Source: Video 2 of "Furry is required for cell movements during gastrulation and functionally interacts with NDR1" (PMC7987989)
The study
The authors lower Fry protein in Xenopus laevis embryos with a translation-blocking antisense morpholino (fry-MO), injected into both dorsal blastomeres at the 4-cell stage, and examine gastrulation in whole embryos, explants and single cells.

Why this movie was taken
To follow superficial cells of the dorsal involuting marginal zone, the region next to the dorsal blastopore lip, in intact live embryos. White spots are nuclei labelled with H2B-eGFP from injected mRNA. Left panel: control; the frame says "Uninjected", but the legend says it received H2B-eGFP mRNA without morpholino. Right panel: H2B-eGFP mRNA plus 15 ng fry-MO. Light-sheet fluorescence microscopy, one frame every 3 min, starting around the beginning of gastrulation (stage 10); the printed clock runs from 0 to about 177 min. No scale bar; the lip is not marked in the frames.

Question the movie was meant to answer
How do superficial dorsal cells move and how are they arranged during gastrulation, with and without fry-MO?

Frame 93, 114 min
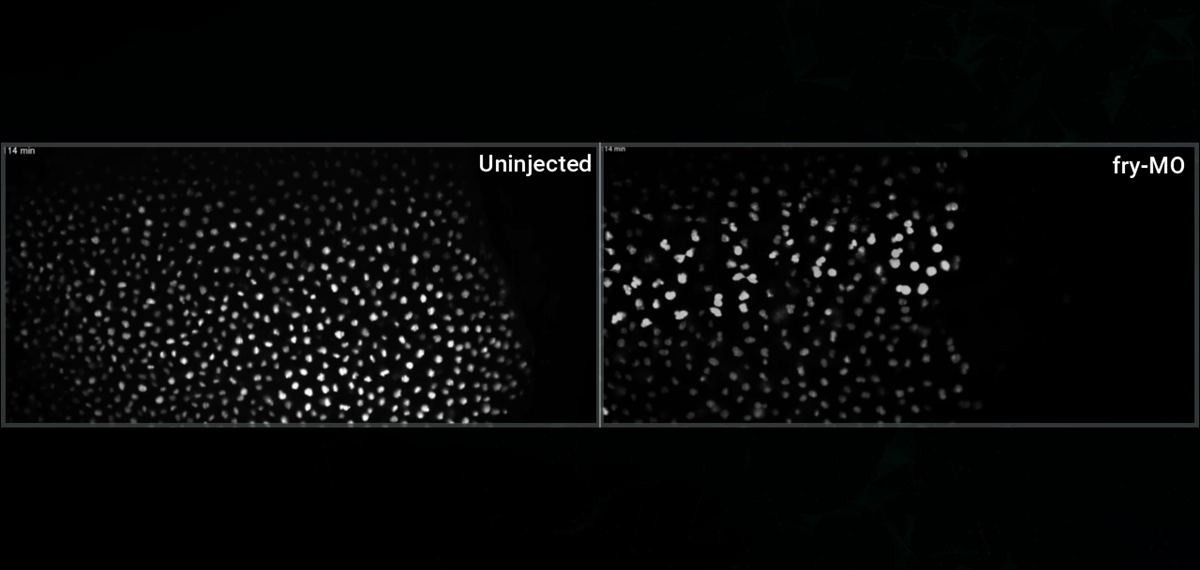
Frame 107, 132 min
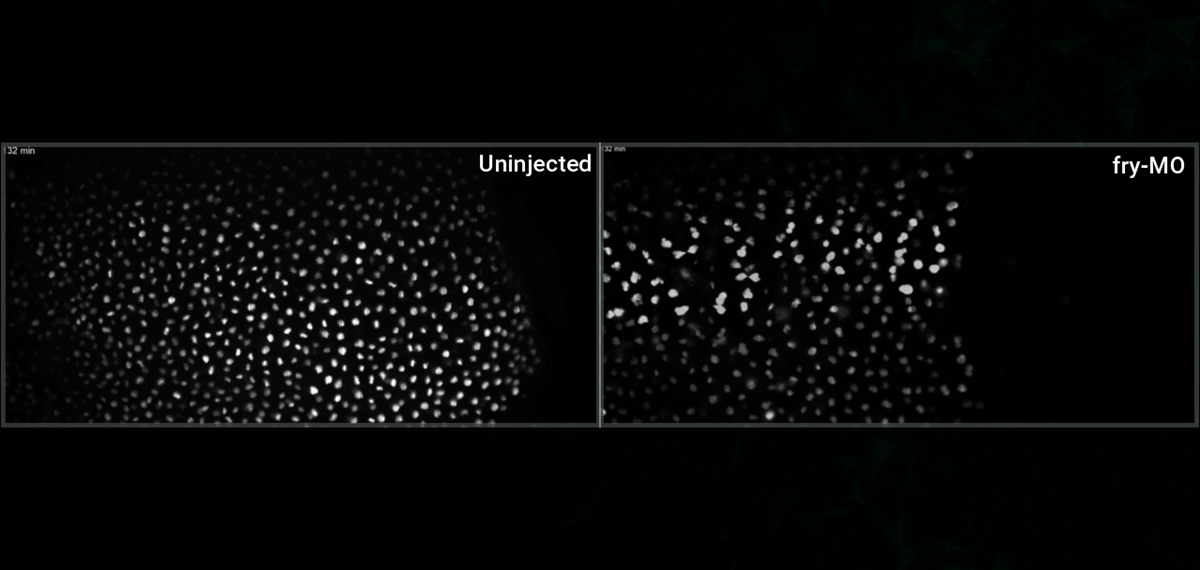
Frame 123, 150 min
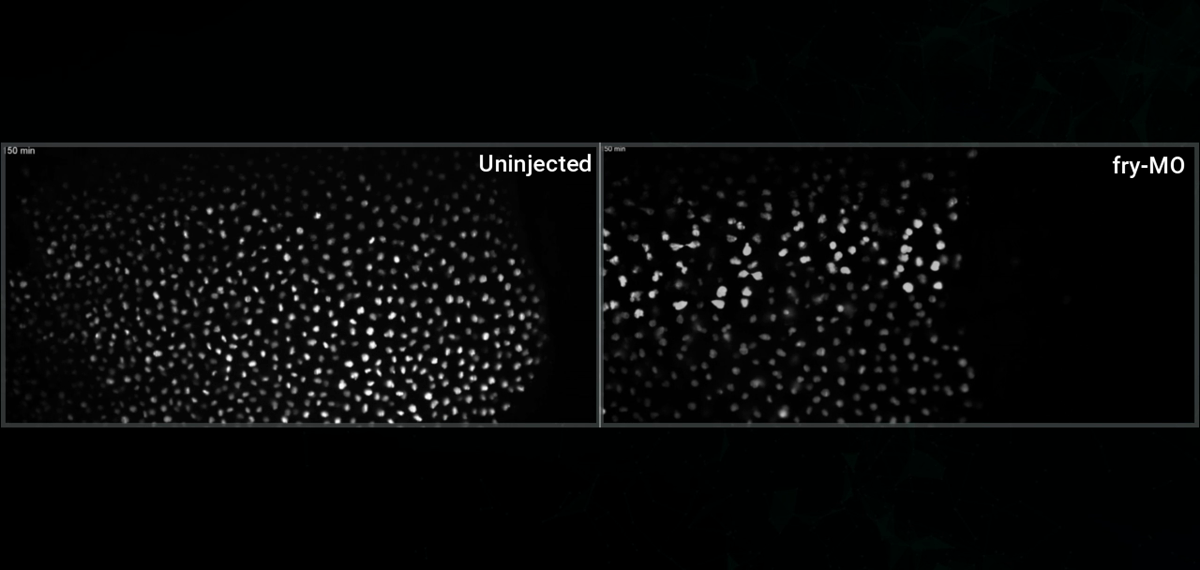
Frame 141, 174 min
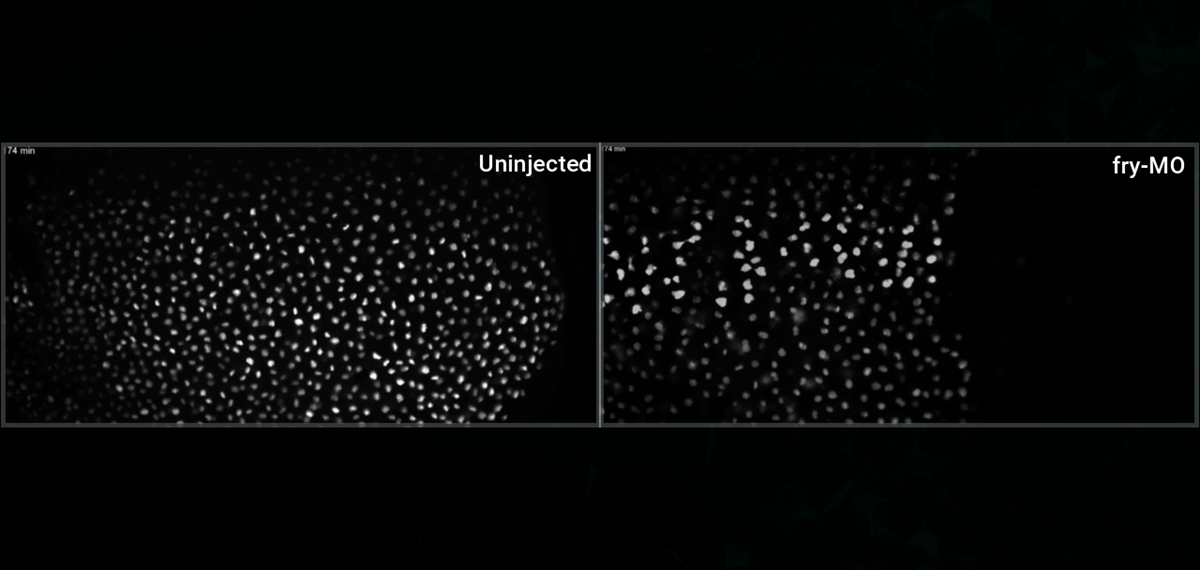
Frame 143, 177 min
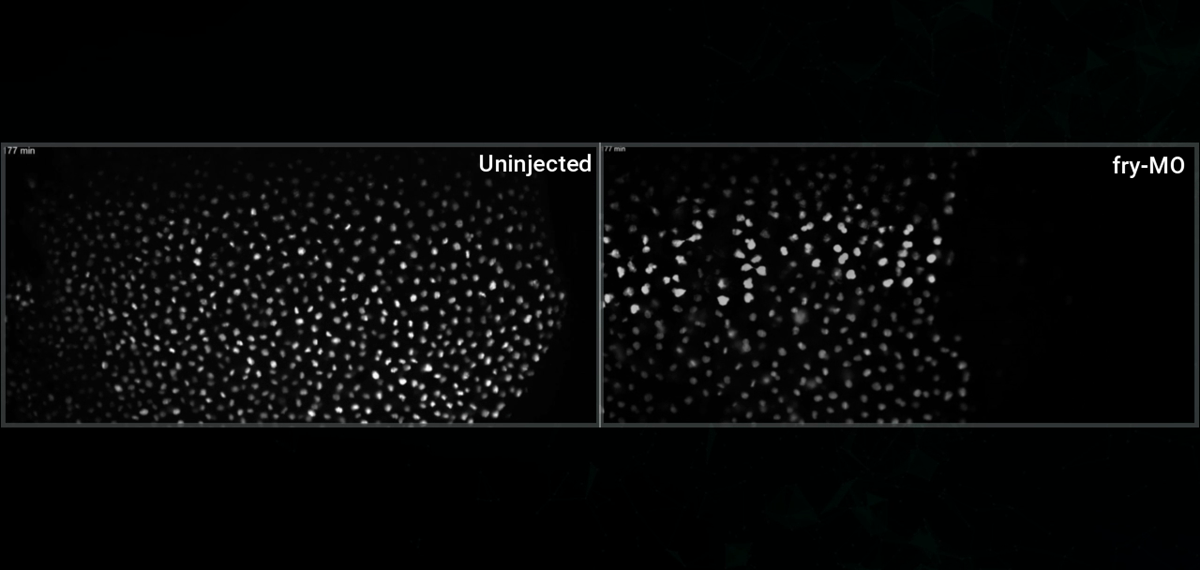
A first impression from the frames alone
The morphant keeps a reduced early advance but stalls as the control enters its narrowing phase. Seen: the morphant sheet moves at roughly a quarter to two-fifths of control speed until about 114 min, then its margin nearly stops by about 132 min. The control starts narrowing along the lip at about 117 min and keeps going. Inference: there may be two successive drives, an early one that is weakened and a later one, probably convergence and extension, that is missing. A uniformly slowed clock would more simply predict continued creeping than an arrest at this time. The coincidence could be chance, and the companion movie's slowly shrinking morphant blastopores still allow late recovery.

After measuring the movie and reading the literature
Fry-depleted sheet narrows early, then stops advancing
In one filmed fry-depleted frog embryo the cell sheet beside the blastopore slows steadily and stops about two hours in, but it does not lack narrowing: it narrows along the lip during the first 90 minutes, before the control does, and the narrowing fades out with the advance.

During normal Xenopus gastrulation the dorsal surface sheet moves toward the blastopore lip and rolls inside. Convergent thickening acts before cells roll in, convergent extension afterwards. The reader proposed that a fry morphant keeps a weak early drive but stalls when the control begins narrowing. Two tests this needs cannot be run: stage matching and replication of the cell-level film. Everything below on narrowing is one embryo against one.

The arrest is real. All 91 morphant cells followed near the margin slowed, 43 of them to below 30% of their early speed; no control cell of 99 did, although 73 also slowed. The margin moved from 267 to 339 px by 114 min and then hardly at all. But the decline is steady: a straight line fits, and a break is not favoured. The coincidence with the control's later phase therefore means little.

The main correction concerns narrowing. In the first three half-hours 41 of 43, 43 of 50 and 46 of 57 morphant nuclear pairs came closer along the lip, against 30 of 64, 28 of 84 and 37 of 80 in the control. After 120 min the morphant shows none (28 of 64, 32 of 64) while the control narrows strongly (76 of 86, 87 of 92). The morphant result survives every assumed embryo curvature up to 90 min. The control's onset, about 80-90 min in the flat view, does not, and could be later. So the late narrowing is absent, but the early phase is not simply weaker.

The companion movie helps partly. One of two morphants pauses at about 35 px radius from roughly 267 to 387 min and then closes; the other shrinks slowly without a pause. Pigment moving inside could affect the traced edge.

The favoured explanation, untested here, is that early convergence persists while the later pull is defective. The paper supports the second half: notochord-domain length does not grow during gastrulation in morphants and explants elongate less. It also describes slow, crowded cells under convergence without pull, but plots no time course. Stalled closure after dnWnt11 is published with the same logic (PMC9064293).

The chief rival is stage or region mismatch. At matched narrowing, lengthening is nearly the same in both panels, which favours it; speed differs almost threefold, which a time shift alone does not explain. Drift or rolling cannot be excluded without 3D data. I call this a new case of a known kind; only the order of narrowing in this embryo is unreported.

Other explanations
(a) Stage or region mismatch, about 0.3, not excludable. For: one embryo each, lips laterally expanded in 10/12 morphants, lip unmarked; morphant strain at clock 0 (about -16 along the lip, +14 %/h toward it) resembles the control near 125-135 min. Test run: at matched narrowing of about -15 %/h, lengthening is nearly equal (control 15.3, morphant 14.2 %/h), which favours this rival, but speed is 1.64 against 0.60 px/min, which a time shift alone does not explain. Afterwards narrowing rises in the control and fades in the morphant; the control film ends too soon to follow this.
(b) Uniformly slowed clock, about 0.05. Against: the morphant narrows first and then stops, the control advances first and narrows later. This assumes matched starting stages.
(c) Rolling, drift or curvature, about 0.1 for the arrest. For: rigid rolling could cancel apparent advance; not testable without 3D data. Against: mean sideways drift below 0.07 px/min and unequal front and rear change. For the narrowing: sphere correction leaves it intact up to 90 min.
(d) Poor embryo health, about 0.05. Against: detected nuclei rise from 190 to 327 and S1 morphants keep closing. No viability test exists.

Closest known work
Nearest: PMC9064293 (opened in part; its figures not viewed). Convergent thickening acts early in the whole marginal zone; dorsal convergent extension starts about 2 h after onset; dnWnt11 slowed or completely stalled closure; cells that switch but cannot perform convergent extension make closure fail. Same: closure stalls around the hand-over with early convergence kept. Left as new: the time course of strain in superficial cells of a fry morphant, with narrowing before the control's, in 1 embryo.
PMC5896886 (opened in part): same sequence of forces; unencumbered explants converge at about 10 %/h. No Fry, no superficial nuclei.
PMC7987989 (source, opened): slow, bunched cells, delayed closure, reduced convergent extension; no time course.
PMC12715262 (Sox8; search result only, not opened): closure and elongation defects.

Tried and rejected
First nearest-neighbour tracker mislinked control nuclei; replaced by correlation-guided linking. Raw frame differences unusable because of repeated frames. Break-point model for the stall not favoured. Sphere correction run on pairs: supports early morphant narrowing, weakens the exact control onset. Stage-shift test run: mixed. Track endings at the lip (control 7 to 55, morphant 0-7 per 30 min) could be partly tracking loss and are not used as proof of involution. A brief control slow-down at about 129-132 min was not interpreted. S1 kymographs were orientation-dependent; the ring was traced instead, with fixed-centre repeat for embryo f and the control. Absolute units not used.

